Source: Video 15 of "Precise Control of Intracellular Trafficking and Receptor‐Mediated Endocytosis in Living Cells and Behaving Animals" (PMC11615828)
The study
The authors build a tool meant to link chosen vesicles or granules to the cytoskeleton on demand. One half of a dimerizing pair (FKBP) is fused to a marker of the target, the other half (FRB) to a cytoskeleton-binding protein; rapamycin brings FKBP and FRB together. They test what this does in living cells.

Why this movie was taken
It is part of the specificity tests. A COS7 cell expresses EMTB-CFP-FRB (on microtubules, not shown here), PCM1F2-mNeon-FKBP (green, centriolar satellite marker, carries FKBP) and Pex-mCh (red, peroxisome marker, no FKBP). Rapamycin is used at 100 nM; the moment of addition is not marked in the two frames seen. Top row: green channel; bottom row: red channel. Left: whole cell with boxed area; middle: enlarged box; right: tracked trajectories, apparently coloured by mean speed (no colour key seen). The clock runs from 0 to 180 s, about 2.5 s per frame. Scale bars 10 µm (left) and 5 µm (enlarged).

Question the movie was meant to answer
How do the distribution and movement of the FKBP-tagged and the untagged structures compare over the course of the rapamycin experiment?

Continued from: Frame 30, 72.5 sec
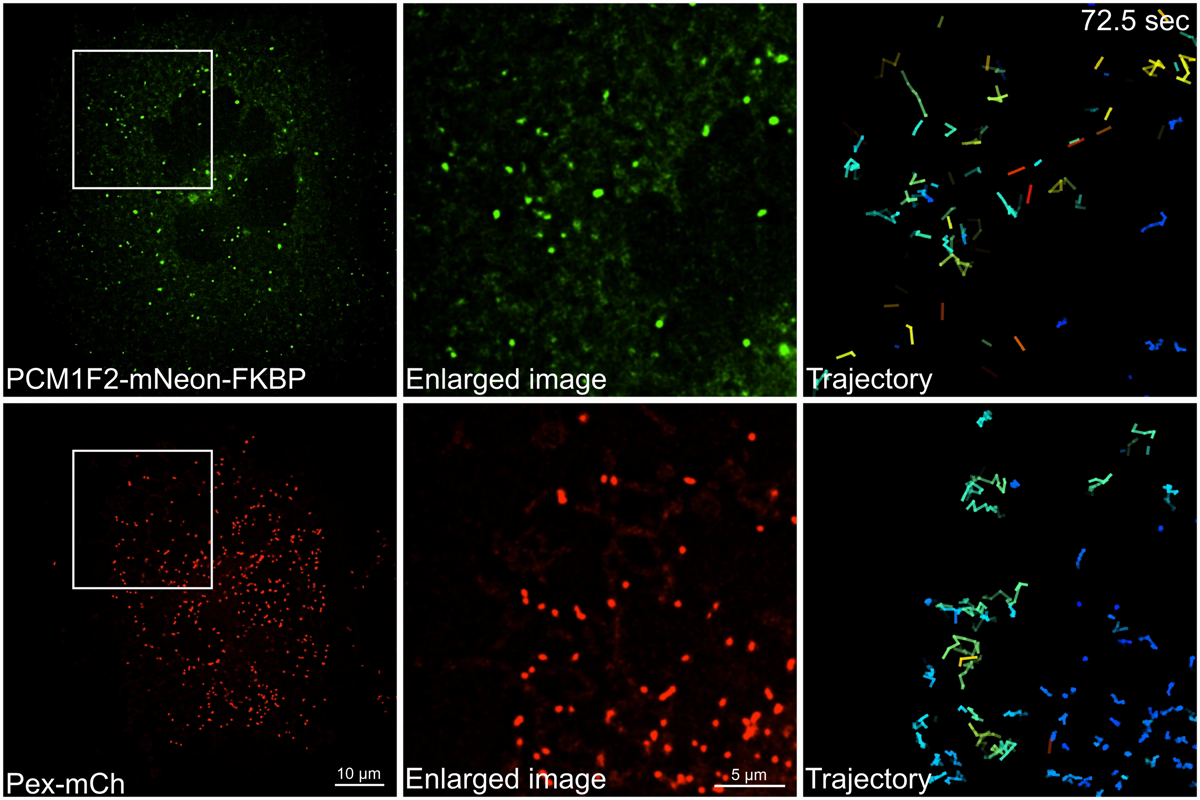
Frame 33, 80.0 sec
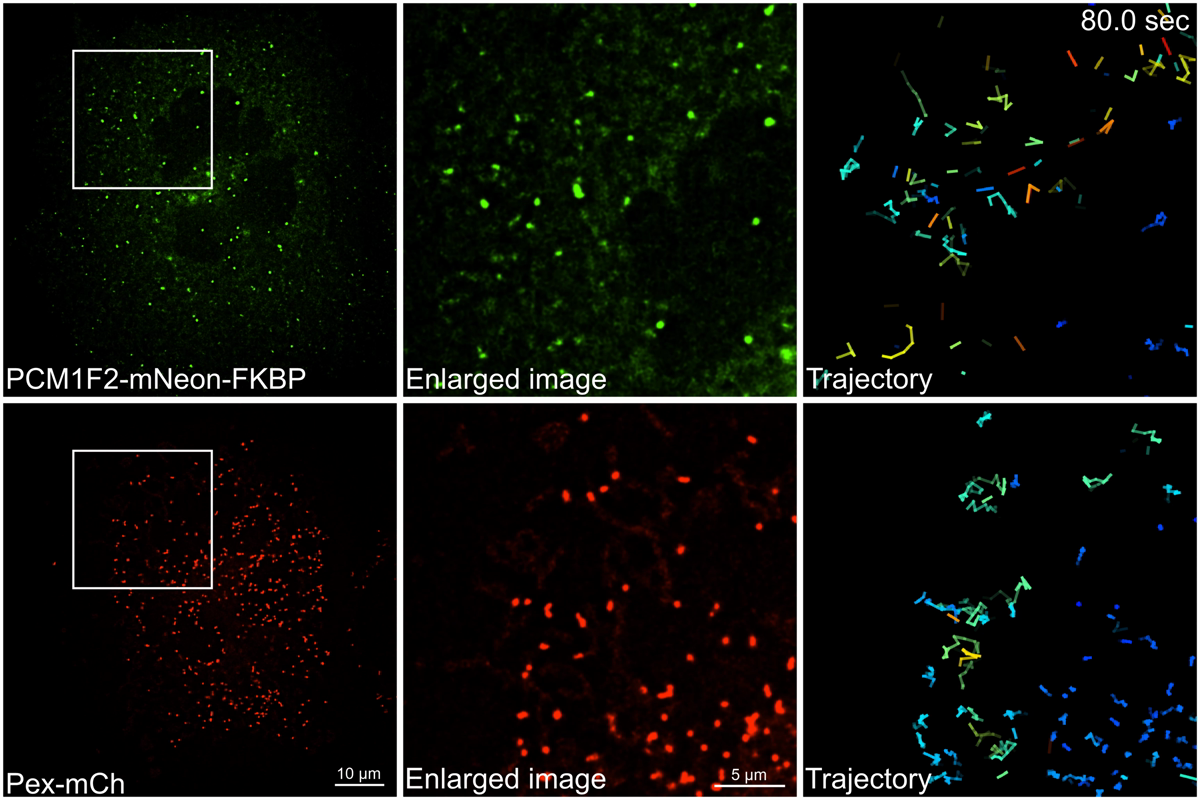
Satellites still move freely at 80 s, with no rapamycin addition marked. Away from the nucleus, a small granule's track lengthens by about 2 µm along a curve between 72.5 and 77.5 s, roughly 0.4 µm/s and heading outward, then slows to about 0.6 µm in the next step. Kinesin transport would fit, although so dim a granule could be mislinked. The bulky satellite that ran outward earlier keeps moving by about 0.5 to 1 µm per step. A smaller granule lies just over 1 µm from it at 77.5 s, and the pair forms one elongated body by 80 s, again contact or overlap rather than proven fusion. Over the dark nuclear area, the upper satellite creeps about 0.7 µm more while its lower neighbour holds within about 0.2 µm.

Two untagged peripheral peroxisomes in contact at 72.5 s part to almost 2 µm, and another rod-shaped one swings nearly upright and back without travelling far, so it is not held rigidly along its length. Crowded peroxisomes still jiggle. The two cargoes have not diverged.

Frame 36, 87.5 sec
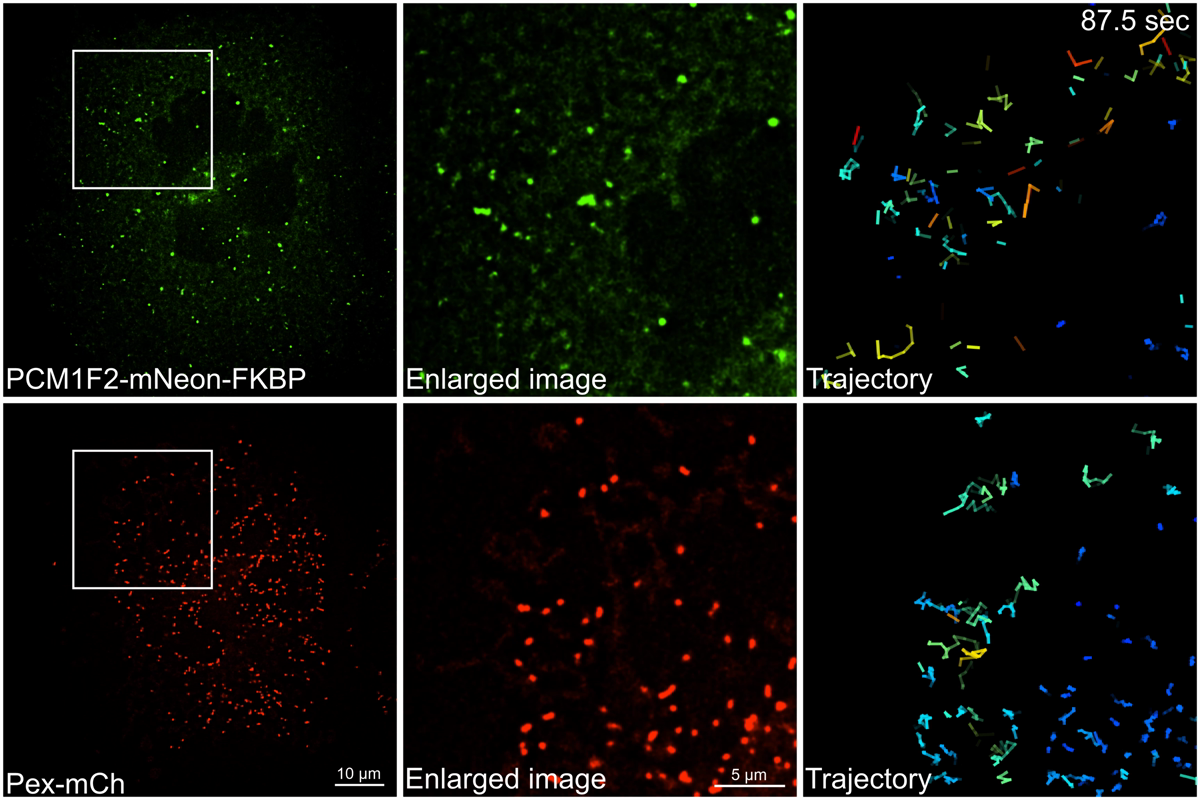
Satellites show no restraint nearly halfway through the record, and no drug addition has been marked. The bulky satellite and the smaller one that met it by 80 s now behave as one unit: the joined body swings from upright to nearly sideways by 82.5 s, then shifts about 1 µm toward the nucleus by 85 s. It is longer and lobed at 87.5 s, so its parts probably adhere without blending, perhaps with a third granule touching. Such turning argues against a rigid hold along one microtubule. Farther out, another satellite looks double at 82.5 s, compact at 85 s and double again at 87.5 s, which fits passing contact or partners leaving focus.

The two satellites over the dark nuclear area hold within about 0.3 µm. The upper one has stopped creeping, another pause of the kind seen before.

Among untagged peroxisomes, the outermost of a peripheral row leaves its neighbours, travelling about 2 µm toward the cell edge and fastest in the last step (roughly 0.45 µm/s), probably motor-driven. Crowded peroxisomes still jiggle, so the two cargoes have not diverged.

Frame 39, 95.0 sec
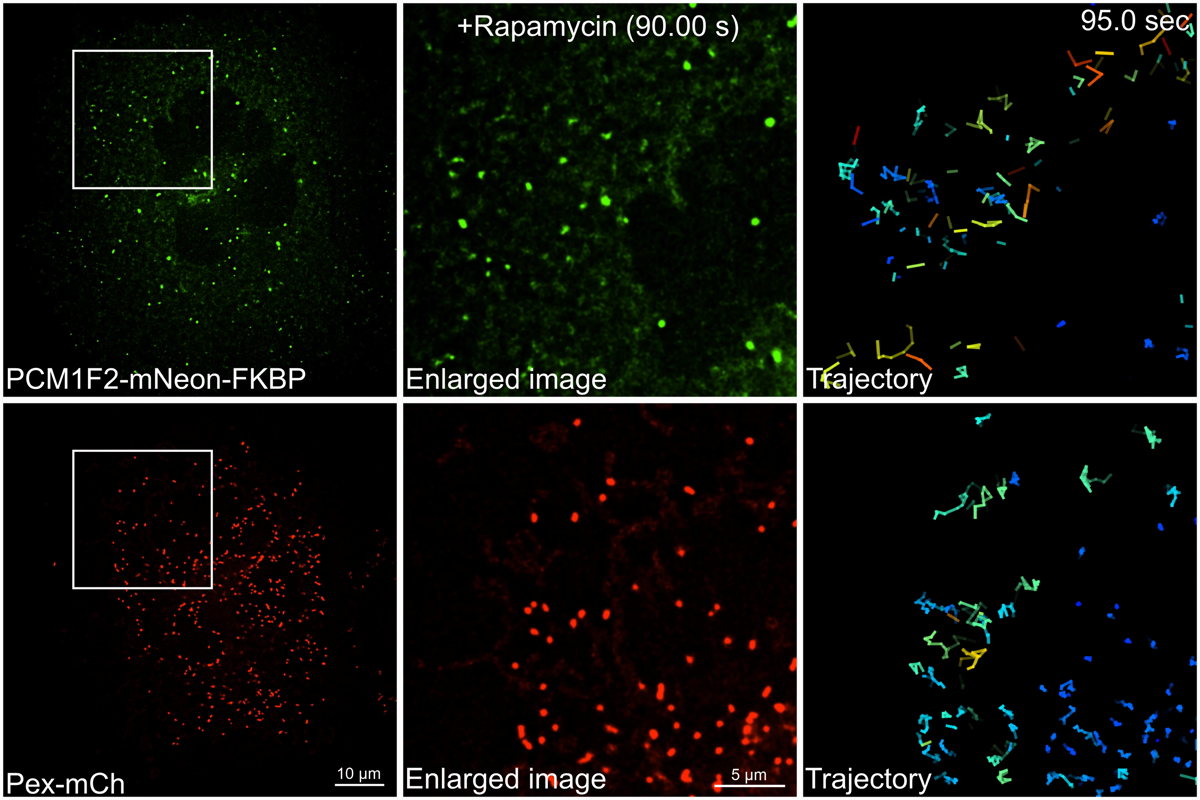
Rapamycin is only now added: the on-screen label gives 90 s, so all the movement so far is untreated baseline. The drug must first enter the cell and bridge FKBP to FRB, so 5 s is probably too short for much EMTB to reach the satellites.

The satellites have not stalled; their typical step stays near half a micrometre, as before. The lobed body beside the nucleus swings and becomes a compact granule by 95 s, shifting about 1.3 µm toward the nucleus; its parts may have separated or now overlap. The double satellite farther out turns from sideways to nearly upright by 92.5 s and ends compact, about 1.5 µm from its start. The two over the dark nuclear area hold within about 0.2 µm, but they paused like this before treatment.

Untagged peroxisomes also continue: one in the peripheral row moves nearly 2 µm, while crowded ones jiggle. This baseline is what any later divergence must be judged against.

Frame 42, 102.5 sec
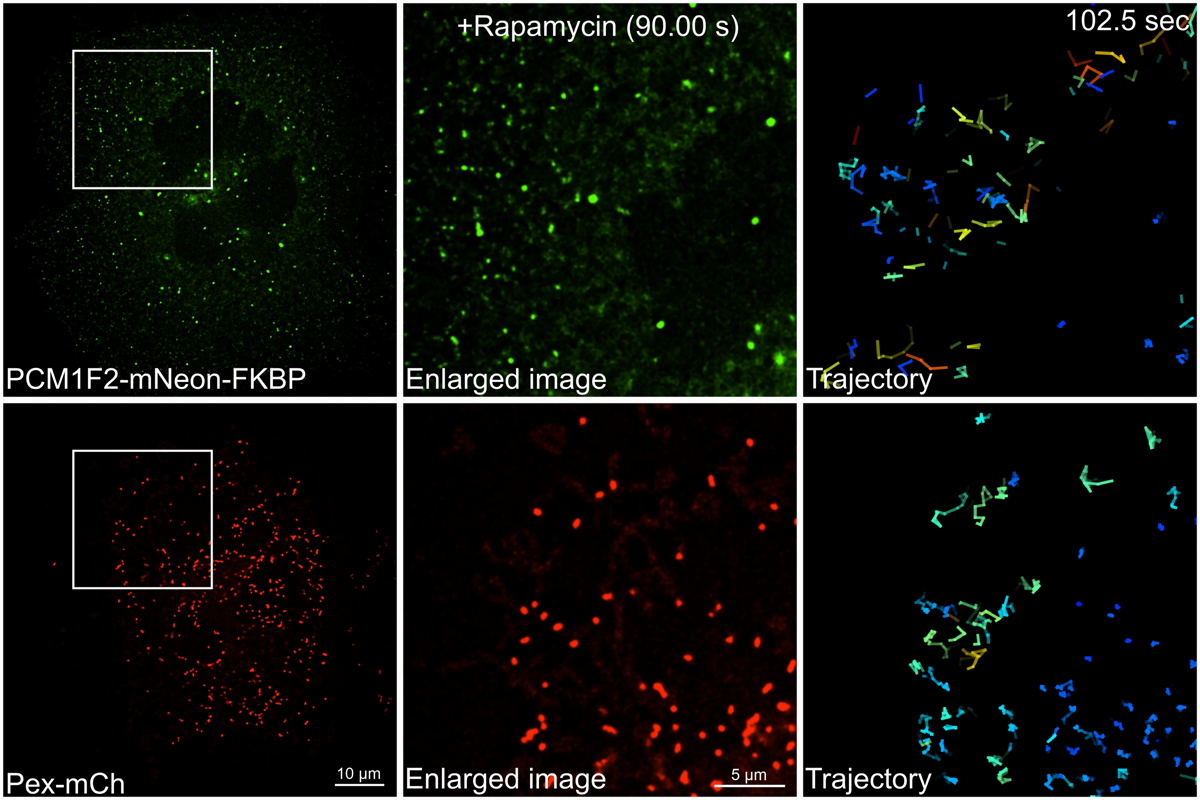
The satellites may be showing a first response to rapamycin, about 12 s after addition. By 102.5 s, many more small, sharp PCM1F2 granules stand out between the nucleus and the cell edge, some in short rows. EMTB may be capturing small satellites that were moving too fast or lying too deep to see clearly, and the rows would fit microtubules beneath them. The jump comes mainly in the last step, so a focus shift is possible, although the peroxisomes show no matching change. Several new satellite tracks are slow, but too short to prove restraint.

Capture is incomplete at best: the bulky satellite beside the nucleus still shifts 0.5 to 0.8 µm per step. The two over the dark nuclear area stay within about 0.2 µm, as in earlier pauses.

Untagged peroxisomes keep their scatter and motion. One peripheral rod swings from sideways to nearly upright while moving almost 2 µm between 97.5 and 102.5 s, so the drug has not arrested traffic generally.

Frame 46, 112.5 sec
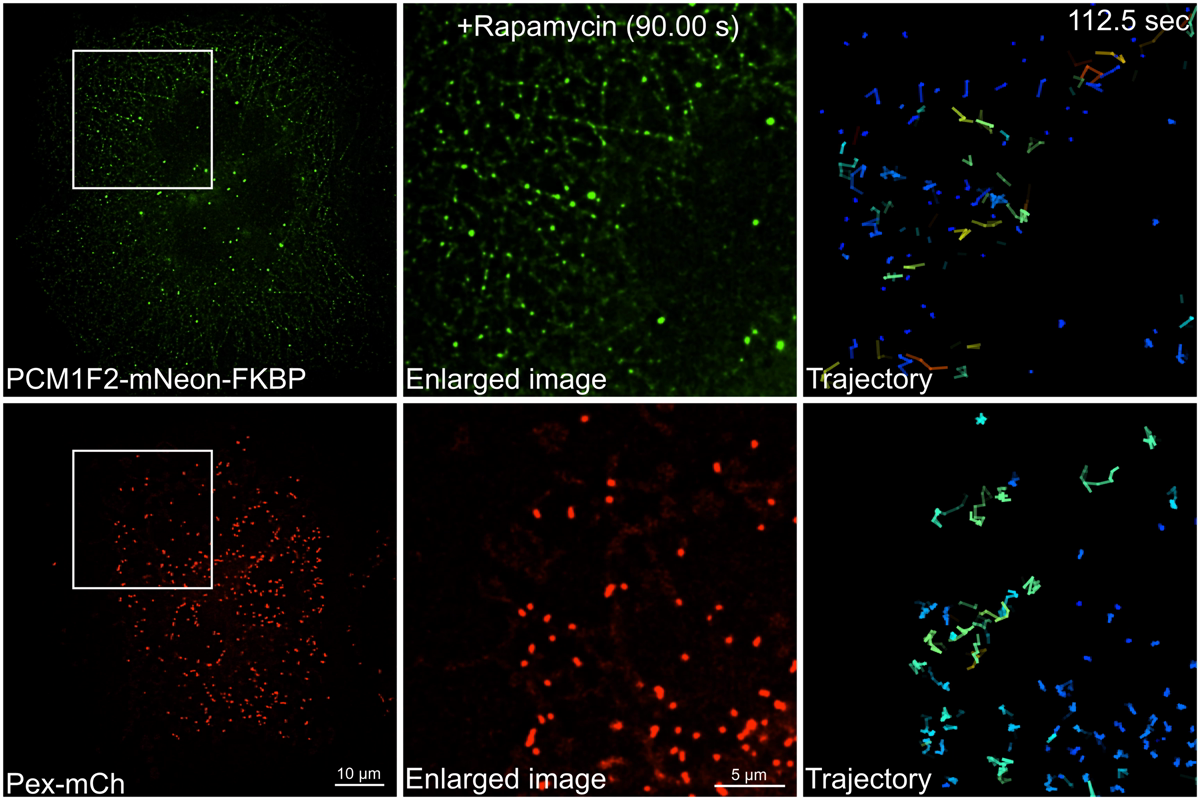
Rapamycin is now locking PCM1F2 onto the microtubules. From 105 s (15 s after addition) the small satellites line up as beads along lines that fan outward through the cytoplasm and over the nuclear edge, with fainter PCM1F2 between them, and the number of distinct granules roughly doubles by 112.5 s. Meanwhile the surrounding haze fades and the bright pericentrosomal pool dims by about a quarter, while signal gains at the periphery and the cell's total stays constant. Microtubule-bound EMTB is therefore probably capturing both granules and less assembled PCM1F2 through FKBP-FRB bridges, drawing the soluble pool out onto microtubules all over the cell. These filaments make the focus shift I raised at 102.5 s an unlikely explanation.

Movement collapses at the same time: the satellites' typical step falls from about 0.5 µm to below 0.1 µm by 107.5 s, and the bulky satellite beside the nucleus, which had been taking 0.5 to 0.8 µm steps, holds within about 0.3 µm. Many weak tethers per granule could outpull the motors. The long, fast tracks still shown are mostly older ones.

Peroxisomes neither align nor stall. Peripheral ones still shift by about half a micrometre or more and rotate, and two in a row come close together, so the two cargoes are now diverging.

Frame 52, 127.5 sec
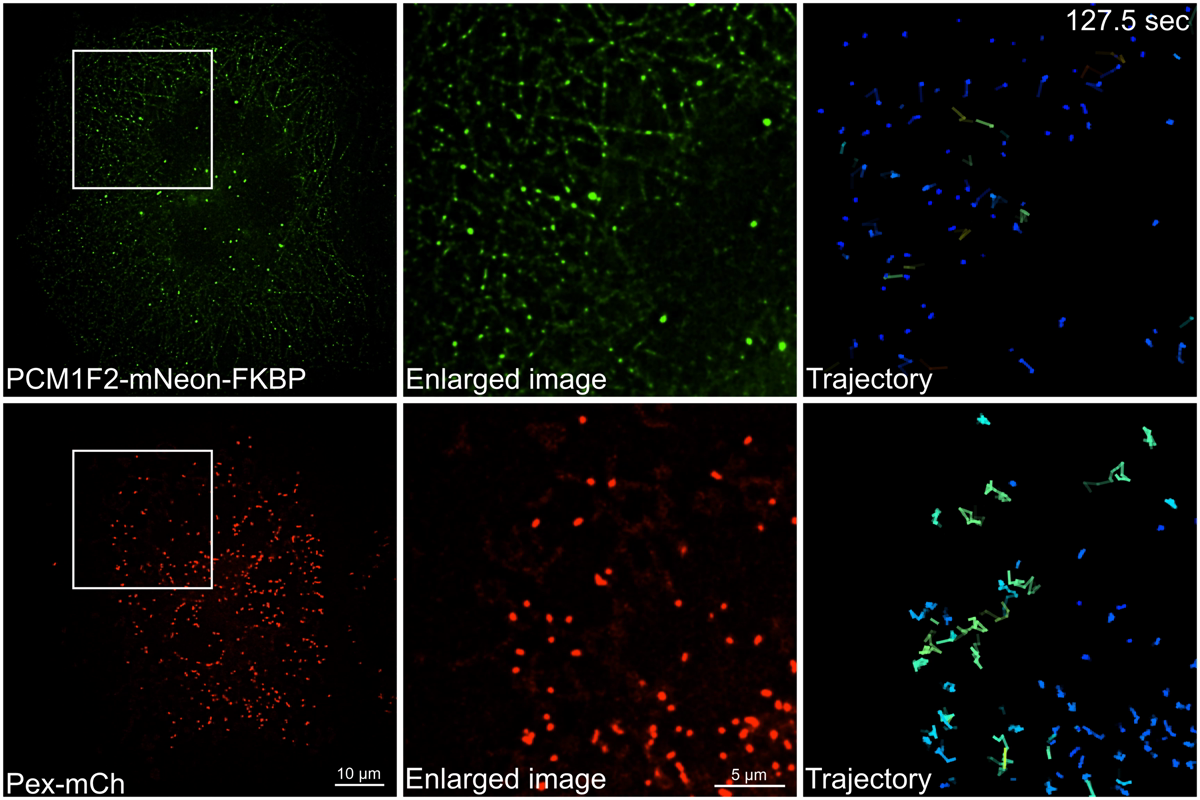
The tethered state has now levelled off: the satellites, arrested soon after 105 s, are almost immobile, with typical steps of about 0.05 µm that hardly fall further. By 127.5 s (about 37 s after addition) the bulky satellite beside the nucleus and those over the dark nuclear area hold within roughly 0.1 to 0.25 µm. Unlike the baseline pauses, almost the whole population is stopped together. The older fast tracks fade and almost no new ones replace them, leaving mostly slow dots.

PCM1F2 also fills in slightly between the beads, so the lines radiating across the cell look a little more continuous, but most of this recruitment was already done by 112.5 s. The large satellites stay compact, so tethering has not visibly dispersed them. They stop where they are, as expected from a tether without motor activity.

Untagged peroxisomes stay separate from these lines and keep moving. Two in the peripheral row touch, part and meet again, while two others shift from stacked to side by side, nearly 1 µm apart. Drug and tether therefore leave peroxisome motion largely intact, supporting selective restraint.

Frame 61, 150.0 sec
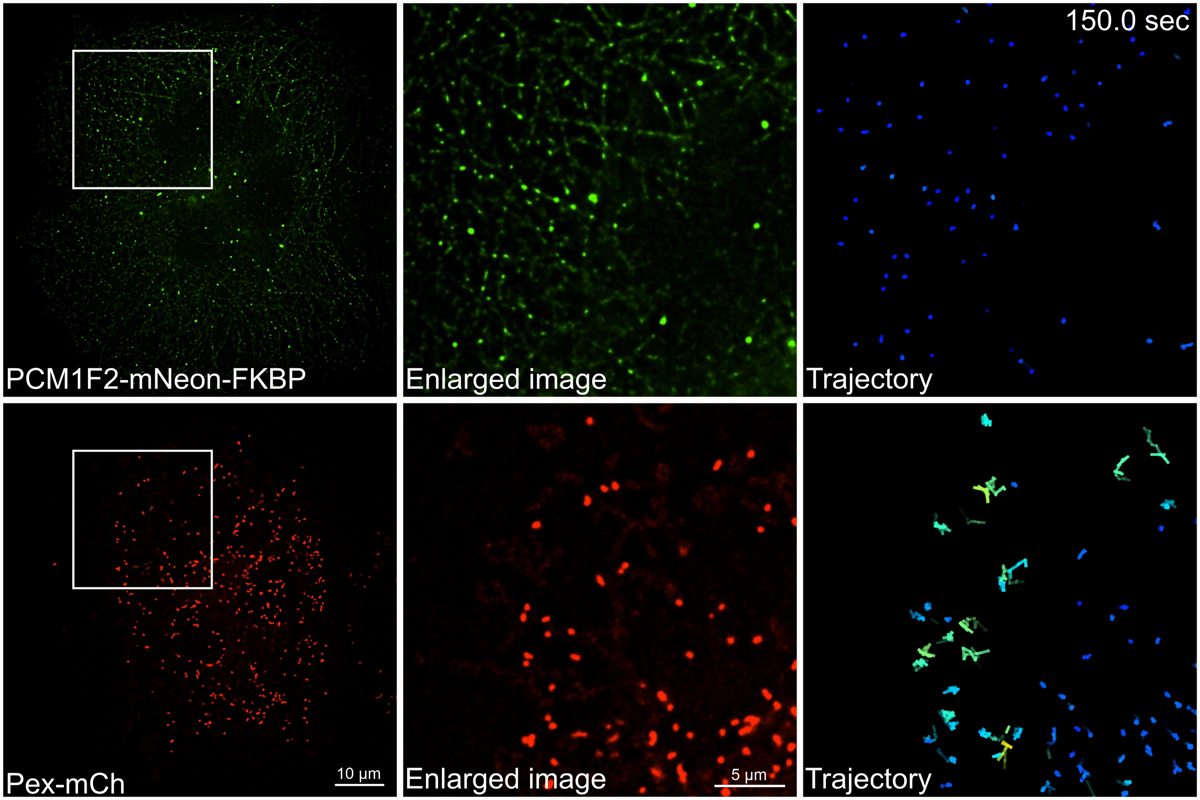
Rapamycin tethering holds its plateau, and the satellites stay locked to the microtubules throughout. The last fast tracks, which were older, fade away between about 142.5 and 147.5 s, and no long ones replace them: nearly every tracked satellite is now a slow dot. The bulky satellites beside and over the dark nuclear area shift only about 0.1 to 0.25 µm in 22.5 s, far longer than most of their baseline pauses. That residue differs between granules and may reflect microtubules flexing or slack in the tether. PCM1F2 still lines the radiating filaments, slightly more continuously in places, while the beads neither gather toward the centrosome nor spread outward. Motors may remain attached but unable to overcome the crosslinks.

Untagged peroxisomes still move and form no such lines. A peripheral pair in contact parts to about 1.4 µm, and a rod near the cell edge turns from sideways to oblique. The crowded ones still jiggle locally, as before the drug, so the divergence persists and restraint remains selective for the FKBP-bearing cargo.

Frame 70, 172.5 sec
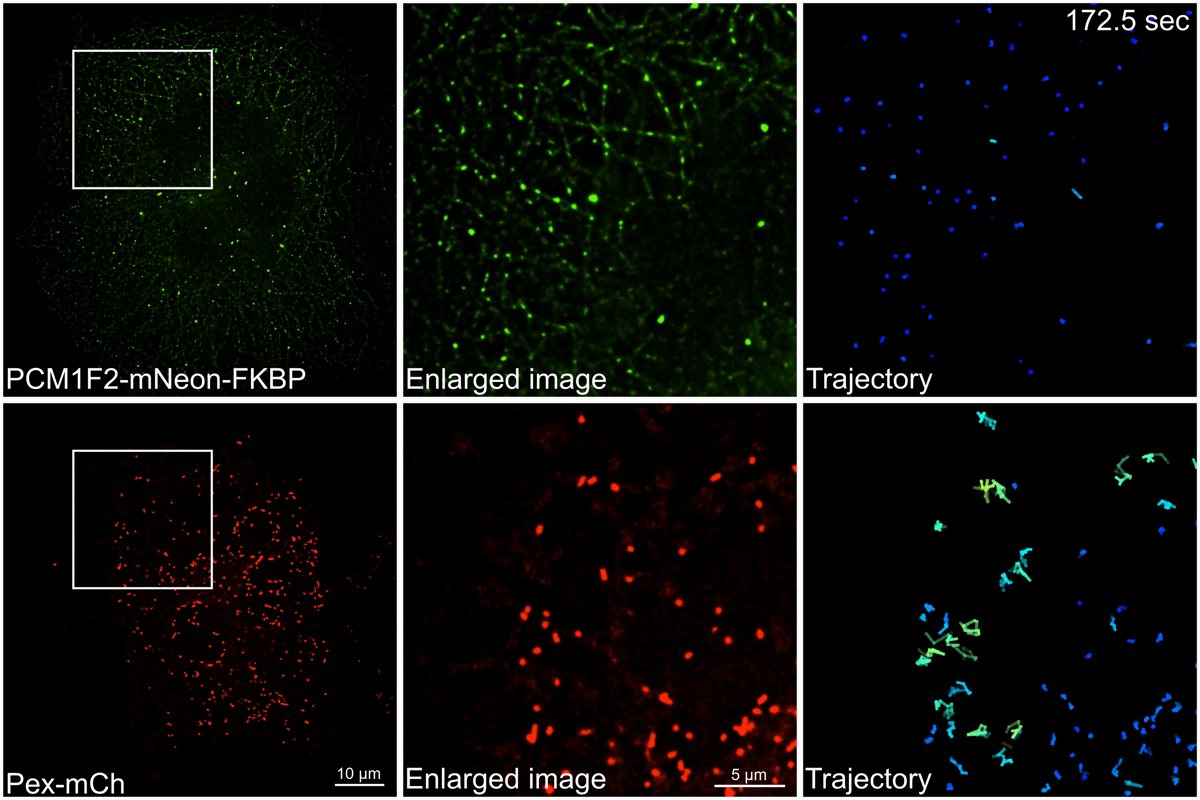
Rapamycin tethering holds for the whole interval, up to about 82 s after addition, so EMTB keeps the satellites on the microtubules through bridges that show no sign of loosening. The large satellite beside the nucleus stays put, and those over the dark nuclear area drift only about 0.2 to 0.4 µm, probably with flexing microtubules. PCM1F2 filaments near the nuclear edge look a little more continuous, so some recruitment may continue. The exceptions are one new, faster track of just under 1 µm that appears near the nucleus between 165 and 167.5 s, and a second very short one that starts from 170 s. The first is a single short segment, so it could be a small satellite slipping free or two neighbouring beads mislinked.

Untagged peroxisomes remain mobile. In a peripheral trio, the middle one appears to leave one neighbour for the other between 170 and 172.5 s, moving about 0.7 µm, and nearby tracks keep renewing their folded paths. The crowded ones still jiggle, as at baseline. Restraint therefore still follows the FKBP tag, not the drug or EMTB alone.

